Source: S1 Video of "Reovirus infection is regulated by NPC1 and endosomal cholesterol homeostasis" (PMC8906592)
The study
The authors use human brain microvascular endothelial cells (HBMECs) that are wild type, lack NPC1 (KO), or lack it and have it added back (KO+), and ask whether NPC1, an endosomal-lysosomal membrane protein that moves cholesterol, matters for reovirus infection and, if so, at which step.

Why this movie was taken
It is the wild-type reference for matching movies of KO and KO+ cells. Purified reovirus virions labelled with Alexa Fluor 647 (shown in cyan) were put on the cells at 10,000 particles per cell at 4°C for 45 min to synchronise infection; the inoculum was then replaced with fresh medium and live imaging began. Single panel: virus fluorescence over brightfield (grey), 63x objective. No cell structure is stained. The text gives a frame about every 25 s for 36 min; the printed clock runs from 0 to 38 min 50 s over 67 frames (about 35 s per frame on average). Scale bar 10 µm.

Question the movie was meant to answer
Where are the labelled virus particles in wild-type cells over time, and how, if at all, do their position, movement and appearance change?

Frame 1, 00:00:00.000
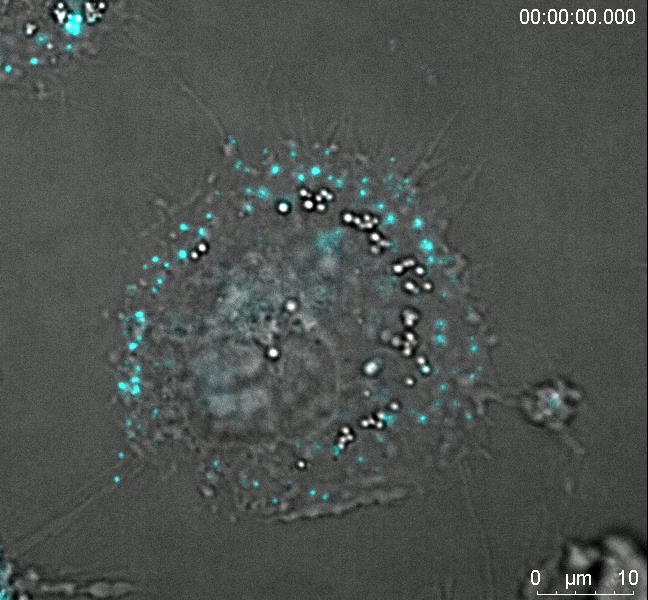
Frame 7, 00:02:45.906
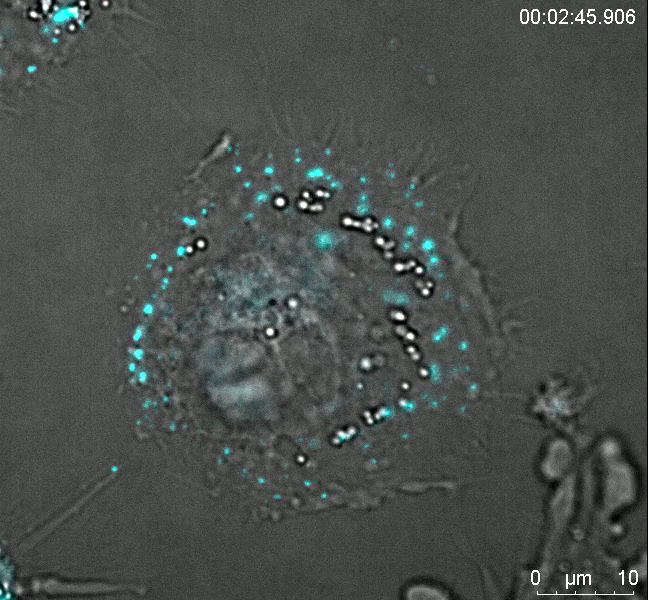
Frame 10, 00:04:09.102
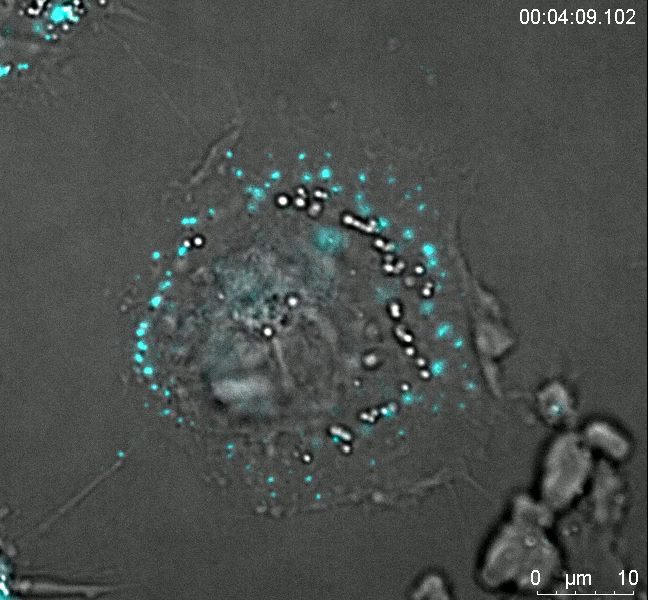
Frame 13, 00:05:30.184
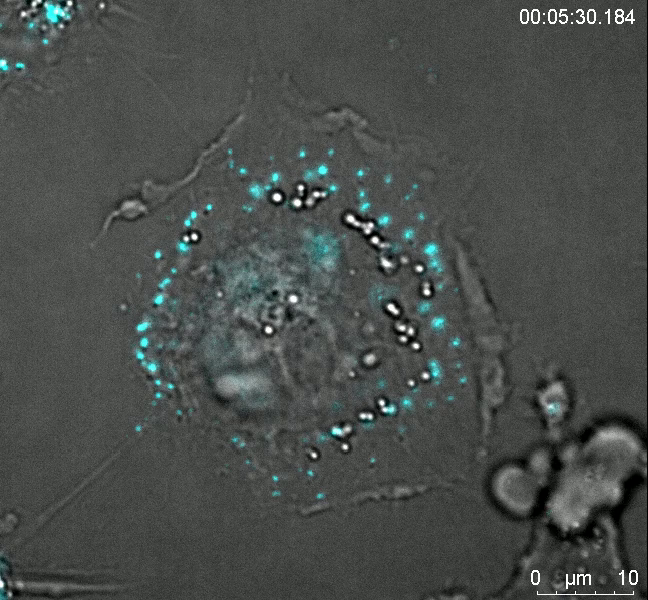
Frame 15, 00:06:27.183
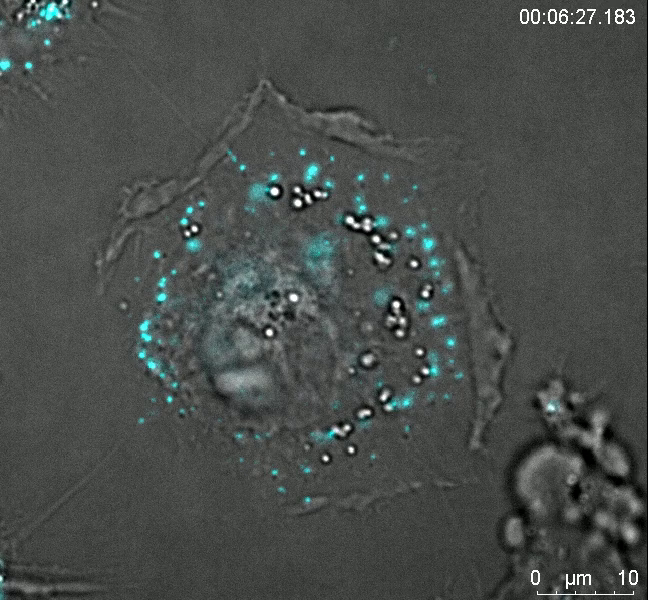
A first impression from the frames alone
Virus ring closes and clusters like receptor capping while the lamella outside stays open. Seen: Alexa 647 puncta scattered at the margin become fewer, brighter foci in a shrinking ring, while ruffles and a broad, almost virus-free lamella persist up to about 10 µm outside it. Known: multivalent ligands can crosslink receptors, which rearward actin flow then carries centripetally as patches and caps. Inference: multivalent virions may cap their receptors and collect where the lamella meets the thick body, before or alongside endocytosis. Two simpler contributions remain: the cell re-spreads after cold, so virus marks the cold-time edge, and the body contracts. Early inward steps while the edge advances or stays put argue against simple edge retraction.

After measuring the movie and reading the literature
Virus ring shrinks; cause cannot be told
In one cell the ring of bound virus shrinks, with some merging, while a virus-poor sheet spreads outside part of it; unlabelled material in the cell drifts inward too, though more slowly than the virus at first, so the movie neither shows nor rules out that the virus gathers its receptors.

The claim that virus caps its receptors would need an actin or receptor label, a test of which side of the membrane the virus is on, and an inhibitor. None exists here, and the finding rests on one wild-type cell.

The geometry is largely real. Mean virus radius falls from 14.8 to about 10.2 µm by frame 55, and puncta from 111 to 54. Crowding explains part of that loss; the excess over simple contraction is 3, 11 and 7 spots in three imaging blocks, and spacing falls in only one of them. Brighter foci are not established, because intensity steps with focus at imaging gaps. The early ring does not close evenly: the median motion is inward in 5 of 8 sectors. The edge advances in 5 of 12 sectors, and in 4 of these virus stays or moves in.

Does virus move relative to its surroundings? Brightfield texture in virus-free patches moves inward on average in 3 of 3 blocks, and the unlabelled droplets form a shrinking ring too. Across the cell, virus is fast where texture is fast in 2 of 3 blocks. But the time-matched test went partly against simple shared flow: in frames 1-19, 22 of 36 tracks were faster inward than texture, with a median excess of 0.085 µm/min (p=0.043), and within sectors the speeds were not significantly correlated in any block. Later differences were not significant (17 of 26, 14 of 22). The method recovered an imposed shift in all 408 patches, but only 84 of 187 tracks could be matched.

So part of the drift is shared with the cell, and a small early excess is left. Surface virus riding actin flow, virus in endosomes, or a different flow in another layer could each give it. That the virus-poor lamella is new margin extended after the inoculum was removed fits the advancing sectors and the Methods but is inference.

Slow inward drift occurs in 2 of 2 other cells, a lasting ring in 0 of 2; their texture could not be compared. The authors report peripheral persistence, coalescence and later recruitment, read as endosomal, draw the membrane outside the ring in Fig 3B, and plot tracks in S4-S6. Virus drift on actin flow is established for other viruses. What is left is a caution: inward tracks in this cell include motion of the cell itself, in an amount this movie does not fix.

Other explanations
1. Surface virus carried by rearward actin flow, with or without virus-induced receptor clustering (capping). For: virus outruns texture in frames 1-19 (22 of 36) and droplets in blocks 1 and 2 (p=0.045, 0.012; droplets lie deeper, so not decisive); some extra merging. Against: texture moves too; early motion is regional; no receptor marker. About 0.2 as the main cause, with capping itself about 0.1.
2. Transport of internalised virus in endosomes, the authors' reading. For: coalescence, and a later central mass in KO and KO+. It could also give the early excess over texture. Against as sole cause: slow, partly shared motion. About 0.2 as the main cause.
3. Focus, bleaching or stage drift. Affects counts and brightness at frames 19-20, 39-40 and 58-59; different sector speeds exclude stage drift as the cause of the shrinking ring. Background patch shift was 0, though fixed pattern could give that. Below 0.05 for the motion.

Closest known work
Nearest opened: PMC2777510 (passages), a review: surface virus drifts by coupling to retrograde actin flow, with receptor clustering as one link; its table lists reovirus as confined, waiting for clathrin pits. Same: slow inward drift. Left as new: only a description of partly shared inward drift of reovirus in one cell, without an actin test.
PMC2518865 (opened, passages): HPV16 transported at actin-flow speed on protrusions, blocked by actin and myosin drugs; far stronger tests.
PMC8041799 (opened, passages): reovirus binds beta1 integrin multivalently and recruits clathrin.
PMC7065821 (opened, passages): several reovirus virions share one vesicle in neurons.
PMC6256031 (not opened; abstract): aquareovirus tracking.

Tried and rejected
My earlier claim that virus and texture move at nearly the same speed: it used texture averaged over each whole block; time matching showed an excess in frames 1-19, so I narrowed it. The '45-90° exception' of a check (frames 20-39, -0.17 against near 0) rests on 3 matched tracks in a check (2 of 3 faster inward), so I do not rely on it; in the same sector in frames 1-19, 6 of 7 matched tracks moved outward less, or more inward, than texture. Brightening as evidence of clustering: confounded by focus. Droplet comparison: different depth and sectors. First texture map, allowing some virus in patches: replaced. KO and KO+ texture, and WT frames 59-67: too few matches.

